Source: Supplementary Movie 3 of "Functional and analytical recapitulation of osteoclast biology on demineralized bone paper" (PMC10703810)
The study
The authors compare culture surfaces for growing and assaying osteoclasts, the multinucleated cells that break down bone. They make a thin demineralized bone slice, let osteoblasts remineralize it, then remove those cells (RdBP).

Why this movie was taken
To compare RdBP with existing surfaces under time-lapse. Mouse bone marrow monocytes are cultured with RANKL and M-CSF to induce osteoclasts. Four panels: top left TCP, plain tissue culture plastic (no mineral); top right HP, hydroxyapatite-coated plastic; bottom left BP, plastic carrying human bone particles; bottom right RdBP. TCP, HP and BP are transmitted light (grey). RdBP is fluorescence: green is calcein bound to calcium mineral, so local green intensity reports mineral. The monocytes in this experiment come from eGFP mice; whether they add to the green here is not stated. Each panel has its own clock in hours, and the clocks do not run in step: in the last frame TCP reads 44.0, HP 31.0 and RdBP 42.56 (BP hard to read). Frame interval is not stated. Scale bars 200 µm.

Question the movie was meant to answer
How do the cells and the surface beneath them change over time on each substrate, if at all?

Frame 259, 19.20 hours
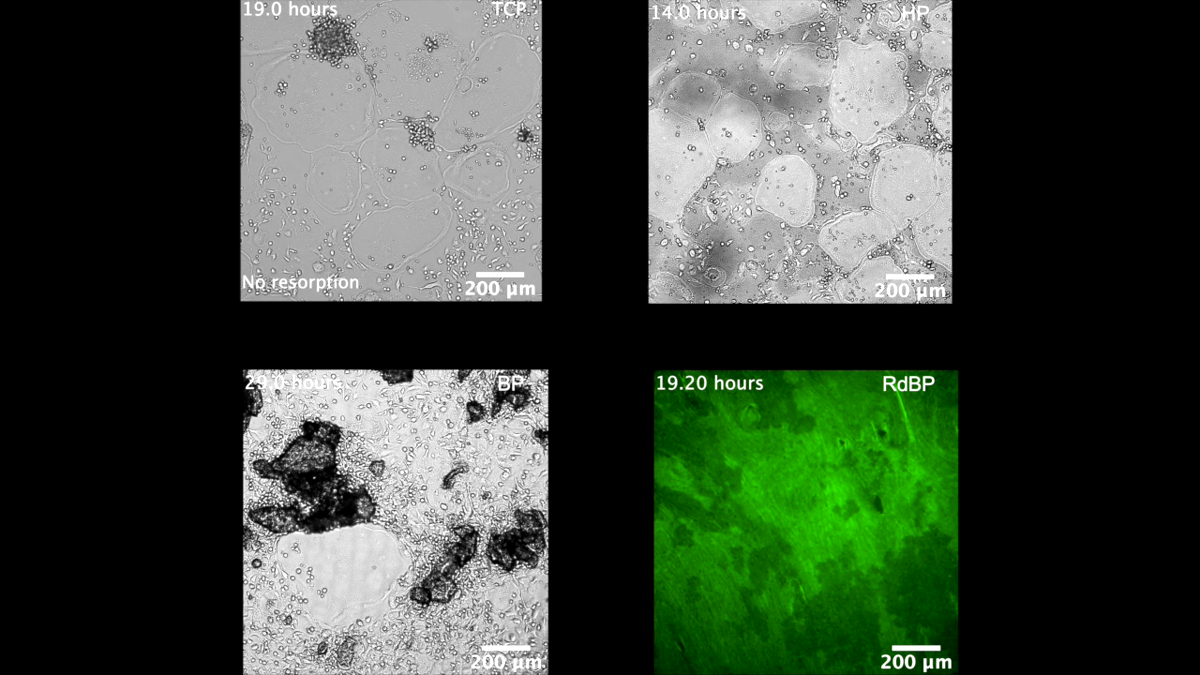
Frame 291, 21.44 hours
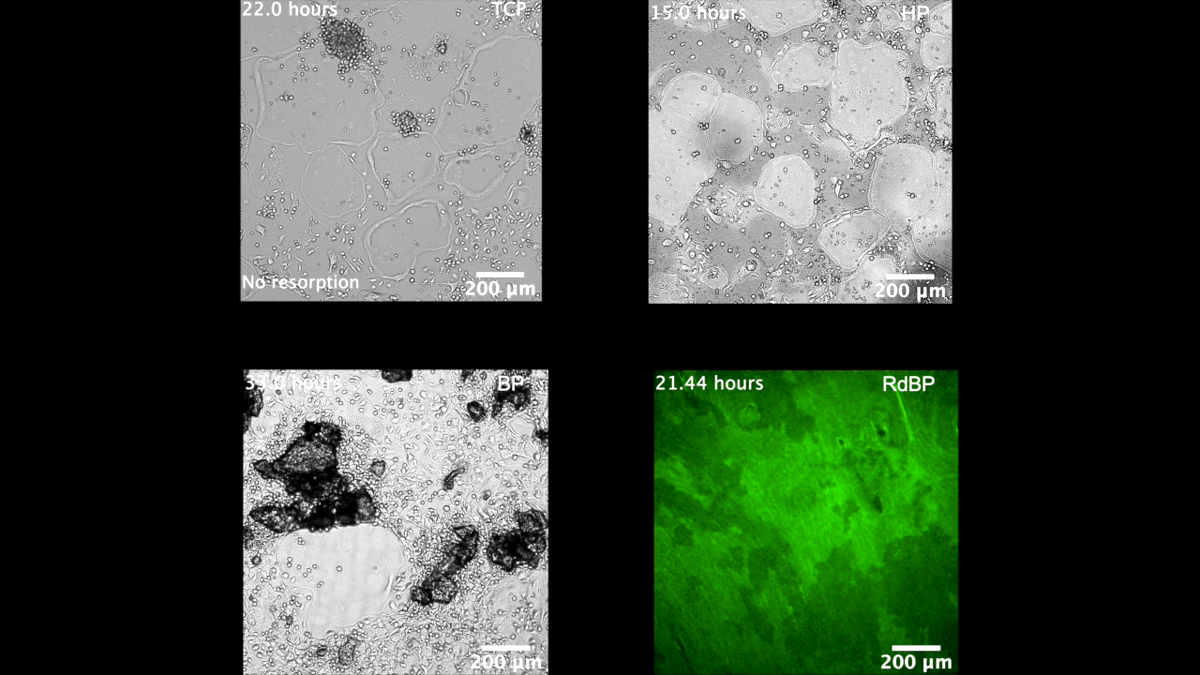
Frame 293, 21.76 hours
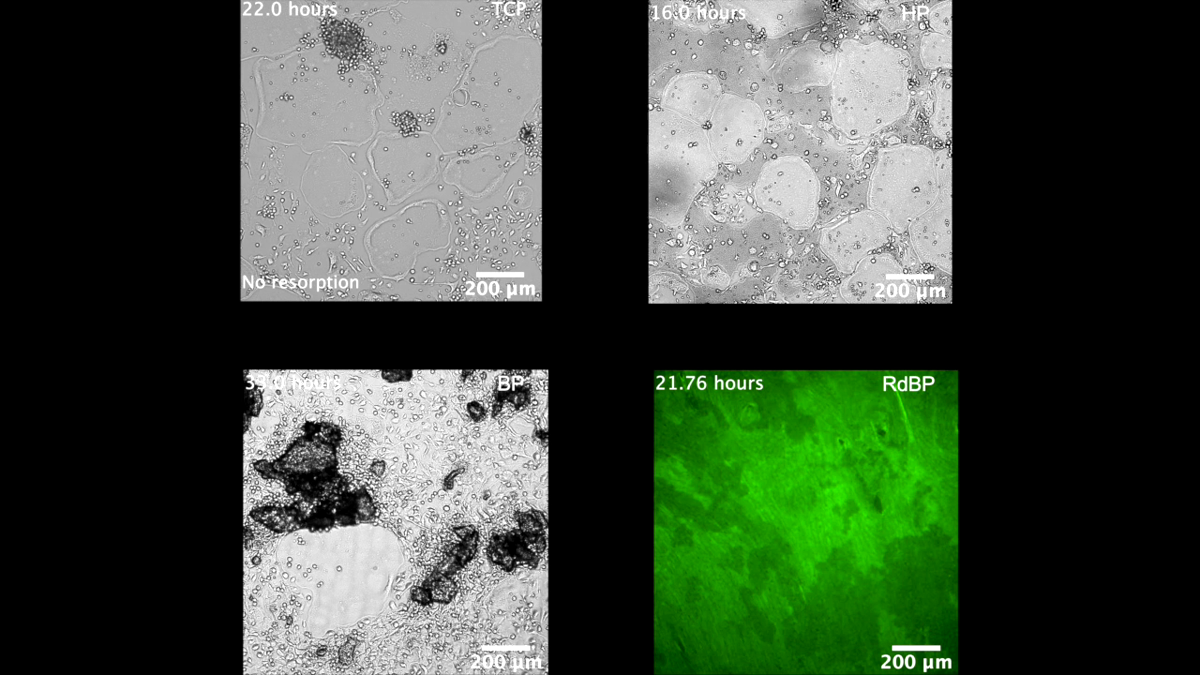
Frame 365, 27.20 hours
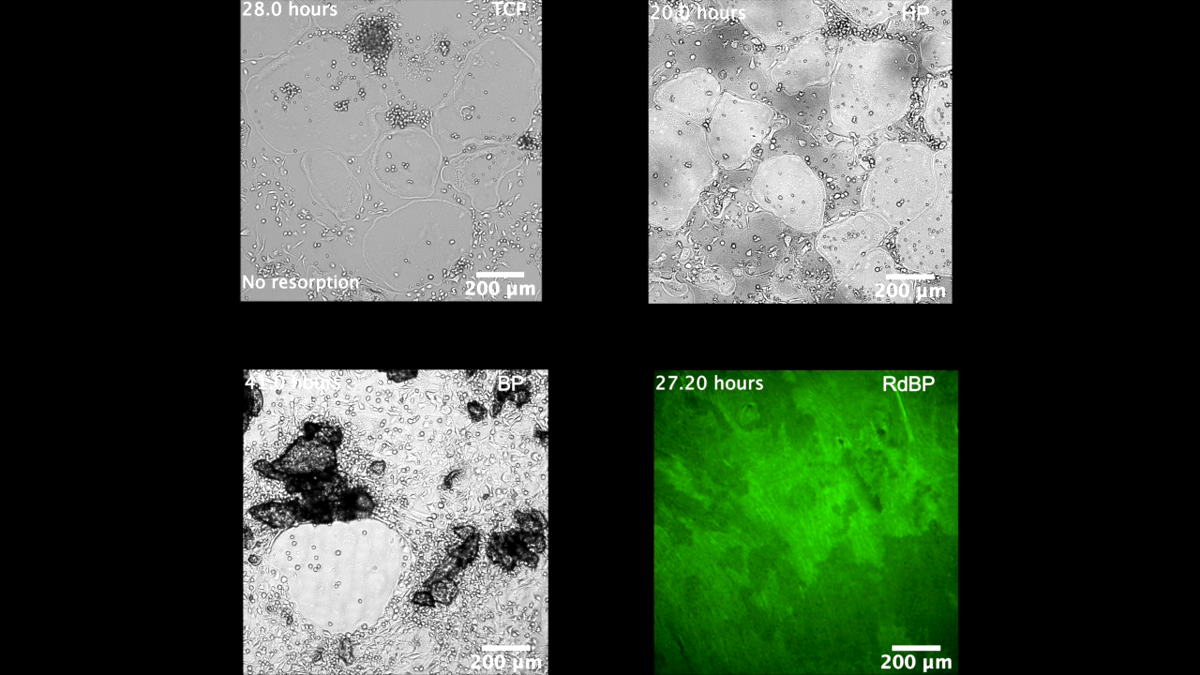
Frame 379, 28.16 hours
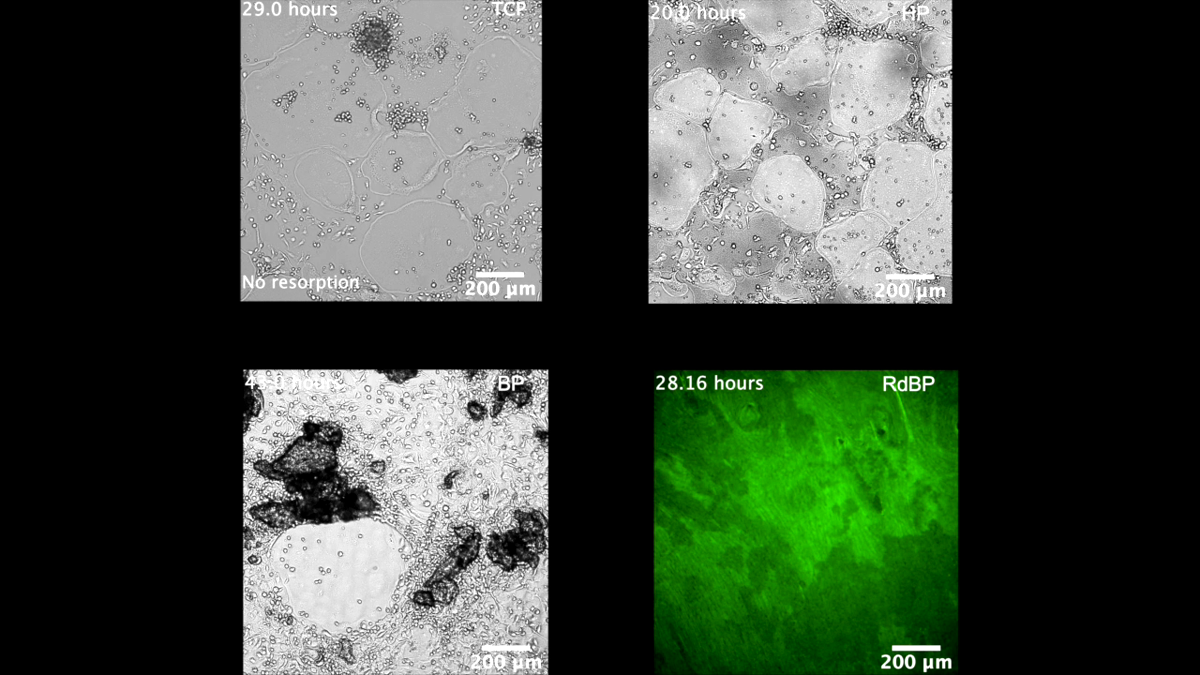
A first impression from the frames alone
Resorption fields stop widening almost together while abundant bright mineral remains beside them. Seen: borders advance up to about 21-24 h, then hardly move from about 26 to 42.56 h at separate fields, although bright mineral still adjoins them. Mineral supply in the plane is therefore not exhausted. Inference: a shared cause is likelier than independent cell fates, such as synchronous osteoclast death, exhausted RANKL or M-CSF, medium acidification or released calcium, or phototoxicity from repeated fluorescence exposure. Osteoclasts on hydroxyapatite and the giant beside bone persist, but they were not imaged in fluorescence and their clocks differ. Vertical digging remains possible.

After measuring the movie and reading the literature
Bone-eating cells stop before the mineral runs out
In this film, cells dissolving a mineral layer stop spreading their pits across the whole view while plenty of mineral is left; the paper already plots this stop, and the film's clock appears to run about 1.7 times too slow.

Osteoclasts dissolving the calcein-labelled mineral of RdBP stop widening their pits while bright mineral remains beside them: 18 of 19 sectors had finished 98% of their darkening by 25.9 clock h. What stopped them is untested here; there is no death stain, medium change or exposure control.

Across the panel's 134 distinct images, newly darkened area is 4.5-7.4% of the field per window up to 23.7 clock h, 1% in the next, and about 0.1% thereafter, the level of the opposite-sign null. Late haze is not hiding a general spread: the same detector finds 18-23% in equal earlier windows and finds artificial late pits at 8 of 8 sites, although it recovers only 23-98% of their pixels. Whole-movie step times are softer, because brightening pixels are also common there.

The stop is a wind-down, not a switch. The rate falls over about 8 clock hours and single growth episodes end at scattered times. Fewer episodes start, and late ones are shorter: early durations predict 7-9 episodes ending after image 85, and one did. That modestly favours a shared late factor, though merging of fronts inflates early durations. A second field, Movie 8, stops at the same image number, probably in the same session.

The hours need correcting. Movie 2 steps by 00:32 in hours and minutes; this movie steps by 0.32 'hours'. Fig. 4H's '24 h' picture of this field best matches images 45-48 in 3 of 3 hand-traced regions, as a 32-minute interval predicts, not image 75; overlap is moderate. The likely reading is that 32 min was entered as 0.32 h, putting the stop at about 41-44 real hours.

The finding is then the paper's own. Its text says resorption stopped by 48 h after about 30% was removed and suggests apoptosis and exhausted monocytes; Fig. 4I plots the plateau in five samples, Fig. 6F repeats it, and reviewers were told the same. Death is the simplest explanation, but is not shown for this condition in what I read. Exhausted cytokines or altered medium remain open.

Light dose also remains open. The coculture was captured 45 times over a shown 135 h, against 134 times over about 71 real hours for osteoclasts alone, so it is no exposure control. Against it, human osteoclasts on bone imaged every 7 or 20.8 min mostly kept extending trenches. The decisive experiment is osteoclast-only wells imaged every 32 min, every 3 h, or only at the end, with and without fresh medium at 36 h.

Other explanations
1. Medium or cytokine exhaustion, acid or released calcium (shared, not death): about 23%. FOR: shortened late episodes. No medium-change record found; untested.
2. Light dose from repeated fluorescence: about 12%. FOR: both fields stop at the same image number; the coculture reported to keep resorbing was imaged 45 times over a shown 135 h, against 134 times over about 71 real h, so it is not exposure-matched. AGAINST: the Søe-group recordings imaged every 7 or 20.8 min, where only about 14% of trench-makers stopped (human cells, other optics). Untested.
3. Independent fates with finite episodes and staggered starts: about 7%. FOR: ends scatter (sd 17 images). AGAINST: the duration simulation.
4. Lateral stop, vertical digging continuing: about 2%. Pit-to-surround difference does not grow late (15.8 to 13.4 grey levels), but haze and a thin calcein coat make depth unreadable.
5. Artefact of haze, focus, display or repeated frames: under 1% (injected discs; 134 distinct images).
Shared session: stage shifts of Movies 3 and 8 correlate (spearman 0.32, circular-shift null maximum 0.24), but frame-to-frame brightness does not (about 0).

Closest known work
Nearest: PMC10703810 (source, opened): same stop, same field, same proposed cause. Left as new: only the timing of separate sites, the probable clock error and the exposure mismatch, which are notes on the data rather than biology.
- PMC5482982 (opened, passages): time-lapse of human osteoclasts on bone; pit events last 2-32 h in one experiment, and about 14% of trench-makers stop during recording. Same: single events end by themselves. Differs: no culture-wide stop in the passages read.
- PMC9437204 (opened, passages): impedance on calcium phosphate reaches a cytokine-dependent plateau. Same: resorption levels off. Differs: no spatial information or cause in the passages read.
- PMC11235081 (opened, passages): demineralized bone paper imaged every 24 h in brightfield; no stop discussed in the passages returned.
- PMC3126821 (abstract opening only, not opened): resorption depends on RANKL; a lead for cytokine exhaustion.

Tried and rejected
- Haze hiding a continued spread: rejected by injected discs, 8 of 8 sites, though recovery per site was 23-98%.
- Duplicate or spliced frames: 134 distinct images, no frozen late stretch.
- Switch-like stop: rejected, rate falls over about 8 clock h.
- Brightness jumps shared by Movies 3 and 8: none (correlation about 0). A shift correlation of 0.85 was driven by a few jumps and falls to 0.32 by rank.
- Cell death from moving green spots: they fade long before the stop (0.8% of pixels early, 0.03% by images 60-66) as haze rises, so not interpretable.
- Coculture resorption: the cells' own green confounds it; only viewed, so its continued resorption rests on Fig. 6F.
- HP and BP panels: not measured for a stop.

